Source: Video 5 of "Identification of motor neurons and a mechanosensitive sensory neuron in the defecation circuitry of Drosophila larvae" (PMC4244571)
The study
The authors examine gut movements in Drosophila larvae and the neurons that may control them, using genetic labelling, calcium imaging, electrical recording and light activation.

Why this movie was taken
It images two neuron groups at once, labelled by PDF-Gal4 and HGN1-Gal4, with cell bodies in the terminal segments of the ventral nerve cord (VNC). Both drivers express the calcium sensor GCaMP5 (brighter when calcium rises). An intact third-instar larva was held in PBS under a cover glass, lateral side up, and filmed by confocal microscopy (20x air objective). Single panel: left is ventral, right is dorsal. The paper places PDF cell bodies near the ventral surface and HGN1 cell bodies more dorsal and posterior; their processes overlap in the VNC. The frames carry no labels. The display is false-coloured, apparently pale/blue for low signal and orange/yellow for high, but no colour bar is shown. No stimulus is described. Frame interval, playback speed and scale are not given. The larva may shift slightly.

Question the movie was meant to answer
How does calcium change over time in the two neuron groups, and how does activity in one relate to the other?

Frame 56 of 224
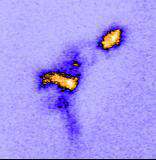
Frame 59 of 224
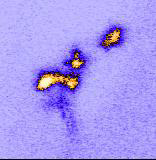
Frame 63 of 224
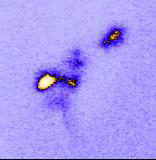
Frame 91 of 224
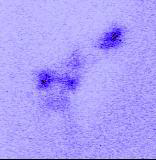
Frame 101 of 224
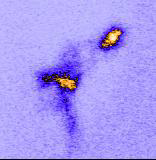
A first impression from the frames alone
The tract lights with HGN1 even when the PDF somata and focus stay unrecruited. Frames: at frame 71 the longitudinal tract is clearly visible and the joining process is lit, but the PDF focus is not and the PDF somata decline. The tract also leads the PDF somata in every paired episode. Background from the study: the longitudinal processes carry strong PDF label and little or no HGN1 label. Inference: if the tract is PDF neurite, PDF neurons can have local, subthreshold calcium signals that do not reach the soma or the focus, and the order of the somata would then misstate when PDF neurons first receive input. Otherwise the tract contains unrecognised HGN1 or off-target neurites.

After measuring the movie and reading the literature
Lit tract belongs to the active PDF cells
A nerve tract that seemed to light up without its own cell bodies is better explained as the outgoing fibres of PDF gut motor neurons whose cell bodies light at the same time, because the two cell groups had probably been named the wrong way round.

The test that would settle this, a sensor in PDF cells alone or two colours in this view, cannot be run on these files. What follows rests on one larva.

The reader saw a long tract light around frame 71 while the left cell body faded and a small neuropil spot stayed dark. That is real. Tract signal rises from 5.0 to 13.5 against noise of 0.6, peaking at frame 72; the spot stays flat and the left body decays. Local background is flat and drift is a few pixels.

The reading depends on cell names. The reader called the left body PDF and the right body HGN1, as the paper's text implies. The paper's pictures say the opposite. Figures 1E and 4E put PDF bodies dorsally and HGN1 ventrally. Video 4 shows two PDF bodies on one side, an HGN1 body on the other and the tract between, the layout seen here. Figure 4H plots PDF first in 3 of 3 paired events, and the Video 5 caption says calcium passes from PDF to HGN1 with left ventral. Here the right and middle bodies fire first. So, by inference, they are PDF, and the left body and spot are HGN1.

With the names corrected the puzzle disappears. In 9 of 9 tract peaks the middle body peaks too, the right body in 7 of 9, and the left body and spot in only 5 of 9. The tract-to-middle ratio of the unmatched event (0.119) lies inside the paired range (0.102-0.139). The tract leads the left body in 5 of 5 paired events because PDF leads HGN1, the paper's own result. Figure 4J already shows the tract lit with the two dorsal bodies.

Some measurements are less tidy. At half-rise the tract is 0-2 frames ahead of the right body, and 4 ahead of the middle body in the last event; the right body has two rises (33, 37) without a tract peak. The tract is not purely PDF: HGN1-only Video 3 shows posterior processes lighting, and a thin strand follows the HGN1-like spot at 0.92. The main strand nevertheless carries the unmatched event: 23 against paired peaks of 26-32, while the thin one reaches 12 against 31-41. A separate map (PMC1933254) describes a ventral as well as a dorsal PDF group, so identity is not certain.

What remains is PDF activity that fails to recruit HGN1: one clear event here and one in Figure 4H. Its cause is untested. I judge the soma-sparing interpretation not supported and the movie consistent with the published sequence.

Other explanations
1. Local PDF signal sparing the PDF soma (reader's first reading): about 4%. It needs left = PDF, so HGN1 would lead PDF in 5 of 5 paired events here, opposite to Fig. 4H and the caption. A ventral a8 PDF group keeps it from zero.

2. Right soma = HGN1 and tract = HGN1 axons (near the reader's second reading): about 6%. For: HGN1 labels posterior processes in Video 3, and red is visible in the Video 4 tract, so the premise of little HGN1 label is too strong. Against: Figs 1E, 4E, 4H.

3. Mixed tract, PDF main strand plus thin HGN1 strand: a refinement of the main reading, likely. The thin strand follows the focus at 0.92. The main strand carries most of the unmatched event.

4. Focus, drift or display scaling: about 1%. Flat local background and opposite changes in left and right bodies.

5. Off-target neurites: about 1%; nothing needs them.

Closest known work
PMC4244571 (opened): nearest, same preparation. Same: PDF then arbor then HGN1; Fig. 4J tract lit with PDF; Fig. 4H an unmatched PDF rise. Left as new: only the tract timing and two-strand measurement in one movie, a small detail.

PMC1933254 (opened): pdf-Gal4 map of the larval cord. Same: PDF axons leave by a segmental nerve, terminal-plexus dendrites, a dorsal a9 group. Differs: anatomy only, and also a ventral a8 group.

PMC5818553 (abstract only): GCaMP signals in larval motor terminals; no soma/tract comparison here.

PMC9120479 (abstract only): worm enteric motor neurons in defecation; analogue only.

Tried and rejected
- Focus, drift and brightness artefacts: rejected.
- Tract as neurite of the left soma: zero-lag correlation 0.30, and left soma absent in 4 of 9 tract peaks. At a 5-frame lag the correlation is 0.83, so in paired events alone a lag-based link could not be excluded.
- Tract carrying no HGN1 fibres: rejected.
- Literature searches for soma-sparing calcium in these cells: no direct match.

